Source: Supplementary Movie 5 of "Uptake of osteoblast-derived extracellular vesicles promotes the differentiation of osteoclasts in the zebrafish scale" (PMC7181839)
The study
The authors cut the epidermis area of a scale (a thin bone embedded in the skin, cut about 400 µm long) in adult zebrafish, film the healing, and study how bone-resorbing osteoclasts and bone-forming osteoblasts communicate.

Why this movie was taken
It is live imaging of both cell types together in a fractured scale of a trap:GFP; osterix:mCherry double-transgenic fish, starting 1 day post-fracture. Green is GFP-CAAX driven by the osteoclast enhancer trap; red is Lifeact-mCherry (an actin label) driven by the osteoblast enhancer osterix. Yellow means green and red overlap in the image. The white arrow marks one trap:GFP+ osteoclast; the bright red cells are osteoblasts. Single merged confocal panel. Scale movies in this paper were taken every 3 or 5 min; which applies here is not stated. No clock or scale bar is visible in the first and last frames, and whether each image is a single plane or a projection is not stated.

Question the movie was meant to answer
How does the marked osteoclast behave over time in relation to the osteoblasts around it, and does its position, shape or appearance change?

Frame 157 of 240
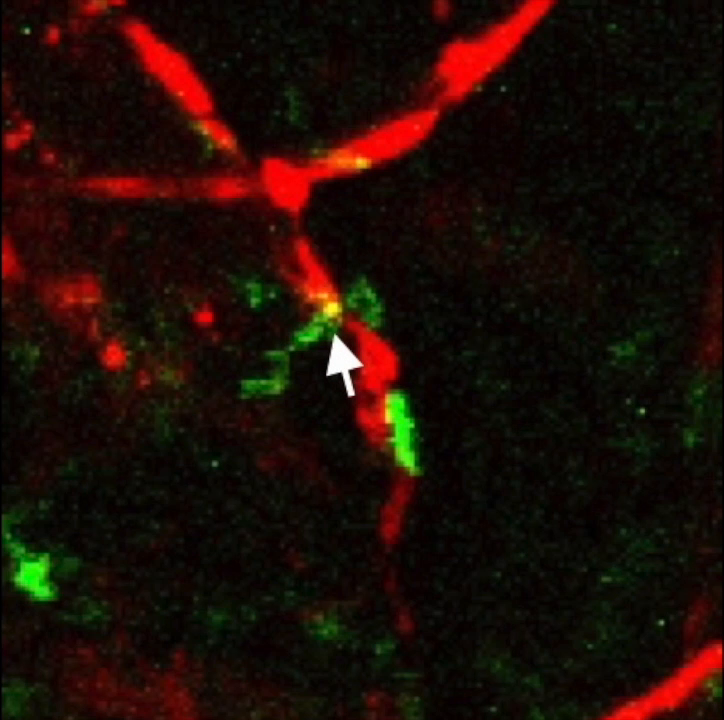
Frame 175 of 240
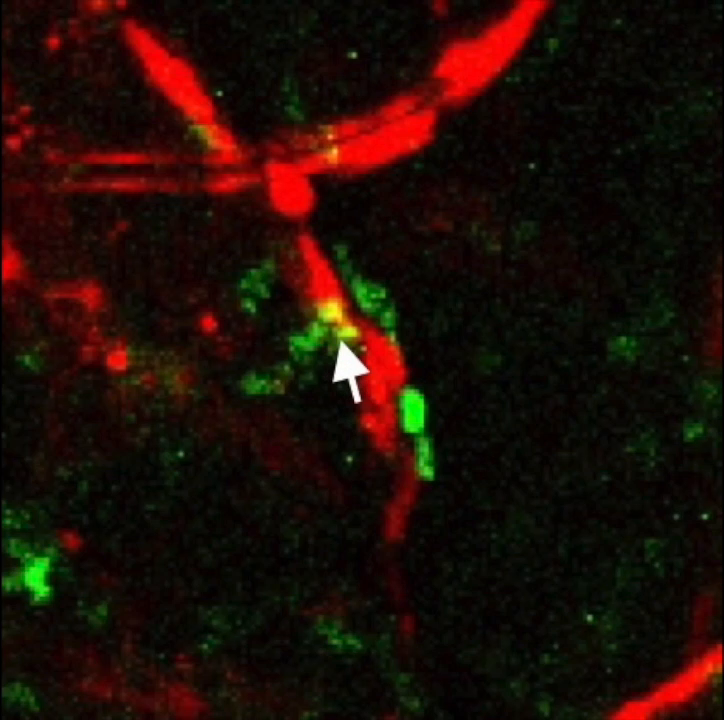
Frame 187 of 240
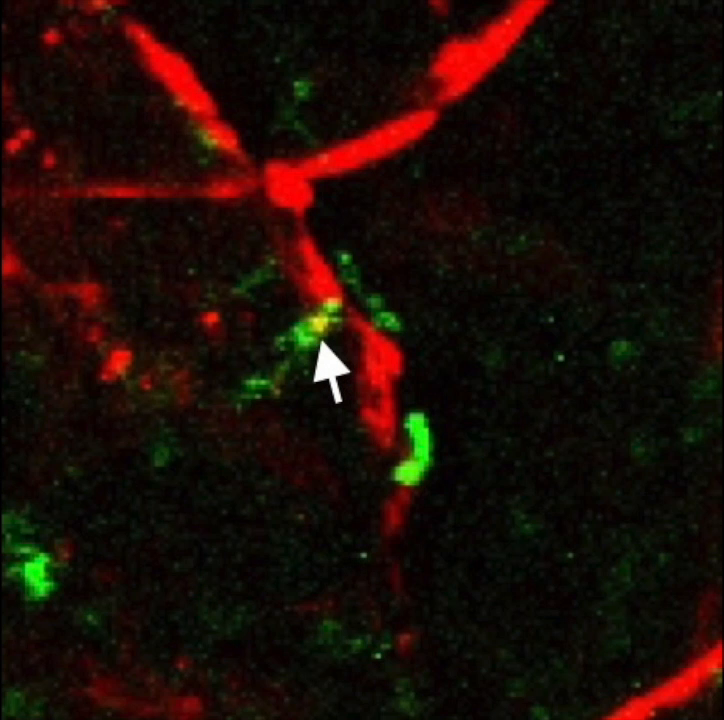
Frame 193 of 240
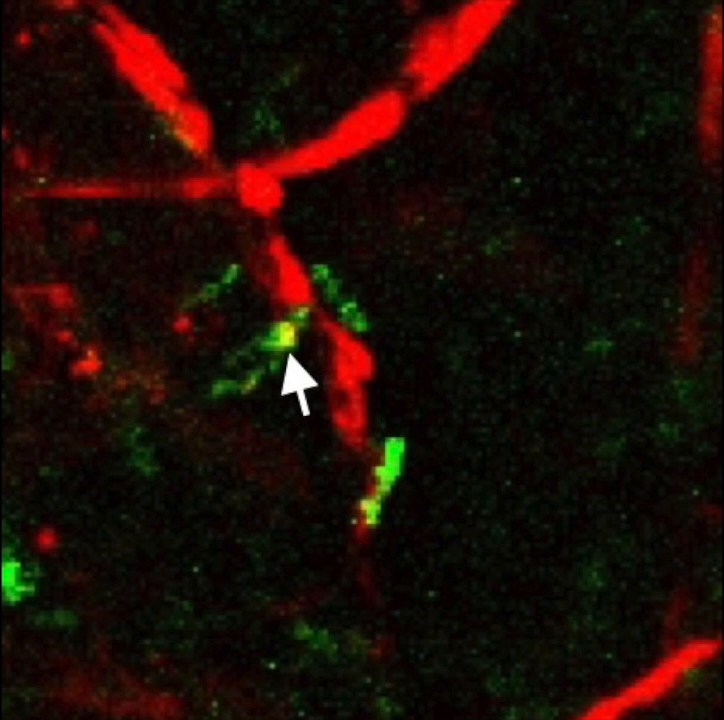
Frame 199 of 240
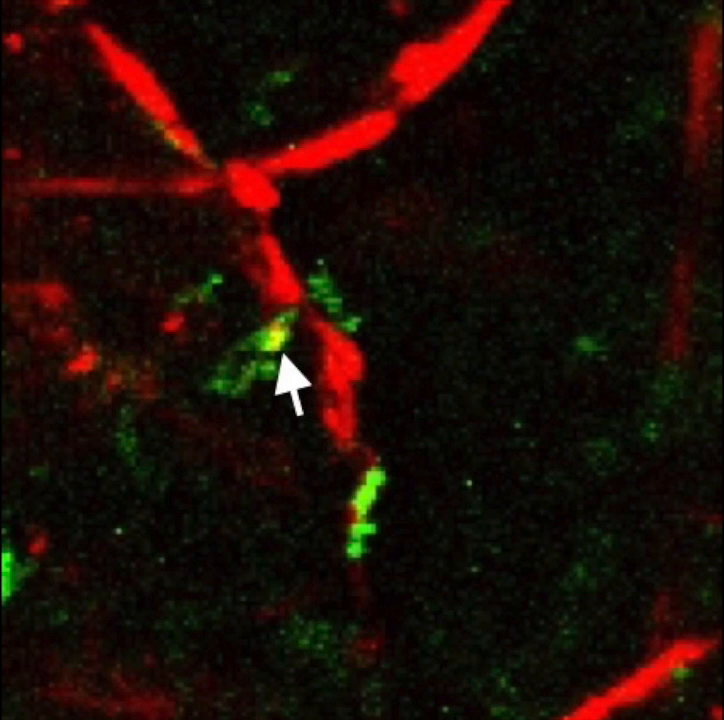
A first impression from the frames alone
A discrete Lifeact-mCherry spot leaves the osteoblast joint inside the marked osteoclast's outline, resembling nibbling of an attached osteoblast. Seen: label overlap flickers at the joint until about frame 175. By 187 a sharp spot lies beyond the osteoblast's end with a thin Lifeact link. The link fades (193-199), a dark gap opens (211-217), and the spot stays at the strand-facing end while the GFP rounds and spreads again (217-240). Inference: the osteoclast took up osteoblast material. The order of overlap, linked spot, then free spot looks more like a piece pulled from a living osteoblast's end (trogocytosis-like) than capture of a free vesicle, and the joint may be where osteoblasts give up material. Lifeact in the spot would mean cytoplasm or actin was transferred. Caveats: the first separation (187-193) coincides with a jump of the whole field and a change in osteoblast thickness. Net travel is also small, so an osteoblast process at another depth is not excluded.

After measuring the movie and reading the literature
Osteoclast gains osteoblast spot; nibbling unproven
In one healing zebrafish scale, one bone-resorbing cell touching the meeting point of two bone-forming cells ends up carrying a small piece of their red label; the authors already call this vesicle uptake, and the film cannot show whether the piece was bitten off an attached cell or was a loose vesicle lying there.

What the claim needs first: depth-resolved images, a visible neck, matched loss from the donor and proof that the donor lives. This film supplies none, and there is one event in one movie.

The marked osteoclast sits where two bright osteoblasts meet end to end. The file holds 40 distinct images, each repeated six times, so the event is nine images, roughly half an hour.

The spot is real. Up to frame 181 no separate red peak above 104 grey levels lies beyond the osteoblast end; at 187 there is one of about 210, present in 9 of 9 images. Red in equally green areas stays at or below about 115, so crosstalk does not make it. Its distance from the bright osteoblast grows from 4.3 to about 12 native pixels, although the spot itself moves only about 6. The field jump follows its first appearance. The brightest GFP point travels with it in 8 of 8 images measured. Association with the osteoclast is well supported; being inside it is inferred.

How it got there is open. The thin link at 187-199 is slightly redder than 95% of equally green areas but within their extremes, and lies in the osteoblast's blurred edge. The osteoblast-end mask is about 25% smaller after 187 than before, which favours a lost piece, but it varies widely and depends on focus and on the merging joint. The decisive step falls between two images. Spot size and brightness match free particles. Sudden appearances elsewhere number eight across the film, too few to make chance arrival at the joint likely, though a vesicle already resting at the tip remains possible.

In Movie 6 the marked cell captures free particles, with a single plane in Fig. 4 supporting uptake; no pinching was seen there. Movie 2 is too coarse to test.

The source paper reports this event as uptake of an mCherry+ EV and cites the movie for it. It shows such particles in isolated osteoclasts. It does not, in what I read, say the particle came off an attached osteoblast. The nearest mechanism is macrophage sampling of living cells. I found no report of it for osteoclasts in a limited search. The event is thus already published; the nibbling reading, at 0.27, is a hypothesis from one case.

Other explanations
(1) Pinching from an attached osteoblast, about 0.3. FOR: first seen 4.3 native px from the osteoblast end after long label overlap there; no bright particle seen approaching; the osteoblast-end mask falls by about 25% around the event; gap red is slightly above the 95th percentile for crosstalk. AGAINST: no resolved neck or stretch, the fall is noisy and confounded, the decisive step lies between two images, and nothing shows the donor alive.

(2) Vesicle already lying on or behind the osteoblast tip, about 0.45. FOR: compact free particles in the field match the spot's brightness and size (half-maximum area about 160-600 px against 274-489); Movie 6 shows free-particle capture. AGAINST: no such vesicle is seen at the tip beforehand. Chance arrival from elsewhere is unlikely: only 8 sudden appearances in 39 intervals over the whole field, none at the joint. That control is not matched, since it excludes spots near an osteoblast and 4 of the 8 had a faint predecessor (76-96).

(3) Osteoblast process or vesicle above or below the osteoclast, about 0.2. FOR: likely projection, net travel only 5.6 native px. AGAINST: it follows the GFP peak (8 of 8) through reversals.

(4) Crosstalk or compression: rejected for the spot; may account for the link.

(5) Drift or jump: rejected for the appearance at 187; can affect later distances.

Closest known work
PMC7181839 (opened, the source): same movie, same uptake, called EV uptake. What is left as new is only the proposed origin of the piece, which is untested.
PMC13253326 (opened): nearest for the mechanism. Macrophages sample living cells by contact-dependent, trogocytosis-like stretching that makes submicrometre vesicles containing cytoplasm. Differs: macrophages and other targets, stretching resolved there.
PMC8873258 (opened): osteoblast vesicles by intravital imaging in mouse, osteoclasts preferentially near vesicle-secreting osteoblasts; no biting in the passages read.
PMC7657398 (opened): medaka macrophages contact osteoblast progenitors and become osteoclasts; the phagocytosis in the passages is of dying osteoclasts.
PMC8112638 (opened): review of RANKL/RANK vesicles; cites the source paper.
PMC5775424 (word search gave no match; only the abstract opening read): direct osteoblast-osteoclast contact controls function in mouse.
PMC3022012 (not opened, abstract opening): macrophage trogocytosis of antibody-coated B cells as submicron puncta.
Searches on osteoclast trogocytosis and engulfment returned no report of osteoclasts nibbling living osteoblasts; a limited open-access search.

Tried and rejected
Drift or jump as cause of first appearance: rejected. Crosstalk as cause of the spot: rejected. Thin link: undecided, above the 95th but not the highest 99th percentile. Donor loss: about 25% lower mean mask after 187, noisy and confounded, so neither shown nor excluded. Size and brightness against free particles: does not discriminate. Sudden appearances: 8 elsewhere, but the control is not matched and makes chance arrival at the joint unlikely. Movie 6, red ball near the red rod under the bright OC: beside the rod at the first image, moves with the OC arm and is later left behind; its origin precedes the movie, so it is not evidence of pinching. Technical failures: phase correlation unavailable; first shift search too narrow after 187, redone.

